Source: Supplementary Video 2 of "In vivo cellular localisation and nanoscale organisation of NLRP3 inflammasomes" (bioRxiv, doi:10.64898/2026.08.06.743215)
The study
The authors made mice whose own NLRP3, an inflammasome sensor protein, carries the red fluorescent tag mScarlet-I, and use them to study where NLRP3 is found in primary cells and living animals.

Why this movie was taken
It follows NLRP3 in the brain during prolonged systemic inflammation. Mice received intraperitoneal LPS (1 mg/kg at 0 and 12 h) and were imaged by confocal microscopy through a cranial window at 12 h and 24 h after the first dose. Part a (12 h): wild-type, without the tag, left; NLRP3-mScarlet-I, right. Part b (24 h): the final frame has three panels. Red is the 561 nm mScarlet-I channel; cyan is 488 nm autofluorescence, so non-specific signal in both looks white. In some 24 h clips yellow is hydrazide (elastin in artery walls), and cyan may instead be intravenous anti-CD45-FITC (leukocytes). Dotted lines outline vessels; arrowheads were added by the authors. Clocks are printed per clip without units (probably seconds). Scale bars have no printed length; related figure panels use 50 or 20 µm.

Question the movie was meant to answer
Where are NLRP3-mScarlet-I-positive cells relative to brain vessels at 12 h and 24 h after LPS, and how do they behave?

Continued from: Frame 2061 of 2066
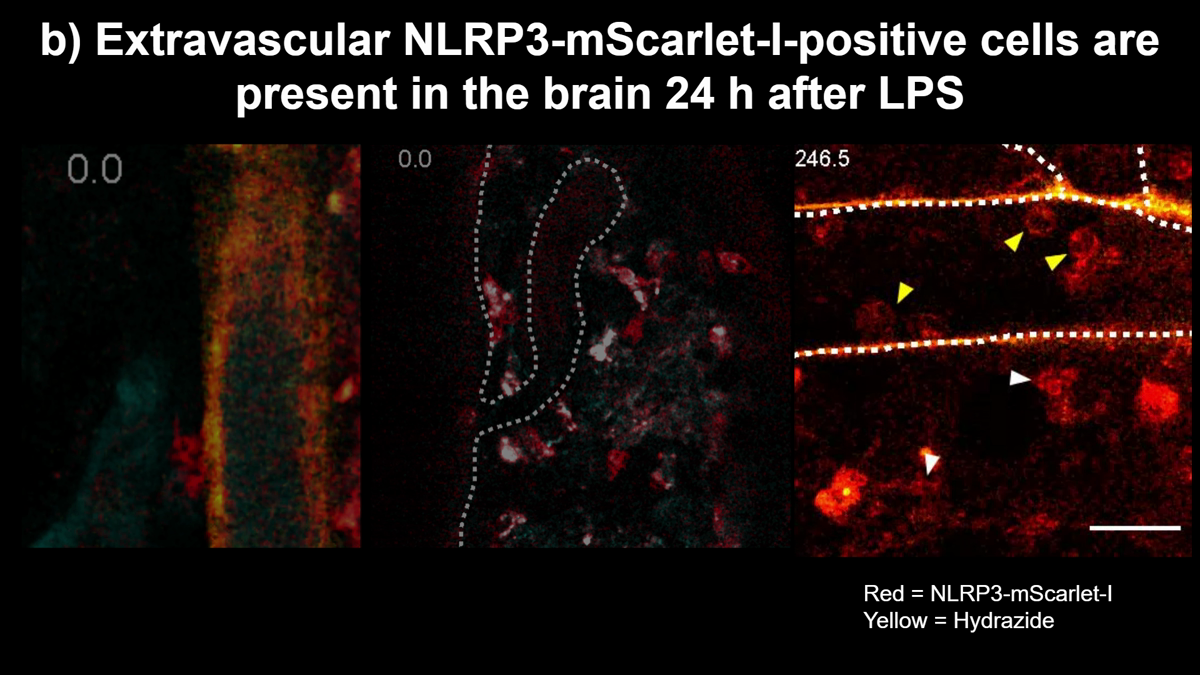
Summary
Systemic LPS makes brain endothelium adhesive and, in other work, primes myeloid cells to make NLRP3. At 12 h, NLRP3-mScarlet-I-positive cells, probably neutrophils or monocytes, collected on the luminal wall and around branch mouths in two vessels. Marked cells stayed within about one cell width of their starting places, one flattening before it moved. Unmarked neighbours came and went, one probably rolling, while another newly landed cell stayed put, so firm arrest and brief capture coexisted. The one wild-type vessel had no such cells.

At 24 h, tagged cells also occupied tissue outside vessels. Some crawled in stops and starts: one followed an artery's outer face for more than two cell lengths by 204.0, and another travelled about three lengths into fibrous meshwork, then faded by 246.5. Others, often granular and autofluorescent, only changed outline and may be macrophages, resident or monocyte-derived. Three tagged cells stayed inside a probable artery throughout its clip. Recruitment from blood would link the two time points, and comparable intraperitoneal LPS does bring neutrophils into the brain (PMC7753044), but each clip is a separate field and no cell visibly crossed a wall.

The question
The movie answers partly. Location is fairly clear: at 12 h, the marked cells lie inside vessels against or near the wall (frames 176–741); at 24 h, tagged cells lie outside (frames 911–2061), though some remain inside (frames 1771–2061). The artery-side crawler lacked the intravenous CD45 label that outlined cells in a neighbouring vessel at 17.0 (between frames 1181 and 1421), which supports its extravascular position. Behaviour is also visible: marked luminal cells are mostly held, with turnover around them (frames 421, 701, 741), while extravascular cells either crawl (frames 1421, 1711, 2011) or reshape in place (frames 1171, 1461, 2061). Wild-type comparisons cover only one field per time point. Lineage, the route into tissue and inflammasome activation remain unresolved, and a few fields cannot show how common each behaviour is.

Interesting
First, tagged cells crowded the branch mouth in the second 12 h vessel, and smaller numbers sat near the first vessel's branch. Disturbed flow or local ICAM-1/VCAM-1 could favour capture there. Confidence is moderate for the clustering, low for the cause; map flow and adhesion molecules across many junctions, then block integrins.

Second, three tagged cells remained inside a vessel with hydrazide-stained walls at 24 h. Prolonged inflammation may make arteries adhesive, whereas arterioles in other tissues support little leukocyte adhesion (PMC5438556). One of these cells and its neighbour kept a bright spot that could be clustered NLRP3 or an autofluorescent granule. Confidence is high that they were held, moderate that the vessel is an artery, low for the spots' meaning; confirm with smooth-muscle labelling and flow direction, and add an ASC reporter and an autofluorescence channel.

Third, tissue cells fell into crawlers, averaging roughly 7–9 µm/min if the bar is 20 µm and the clock in seconds, and stationary, often doubly bright cells. The crawlers may be recruited leukocytes. The granular cells extended processes and shifted their granules without travelling, so they may be resident macrophages or macrophages newly derived from monocytes. Confidence is moderate for the behaviours, low for identity; combine Ly6G, CCR2 and CD206 reporters with volumetric tracking.

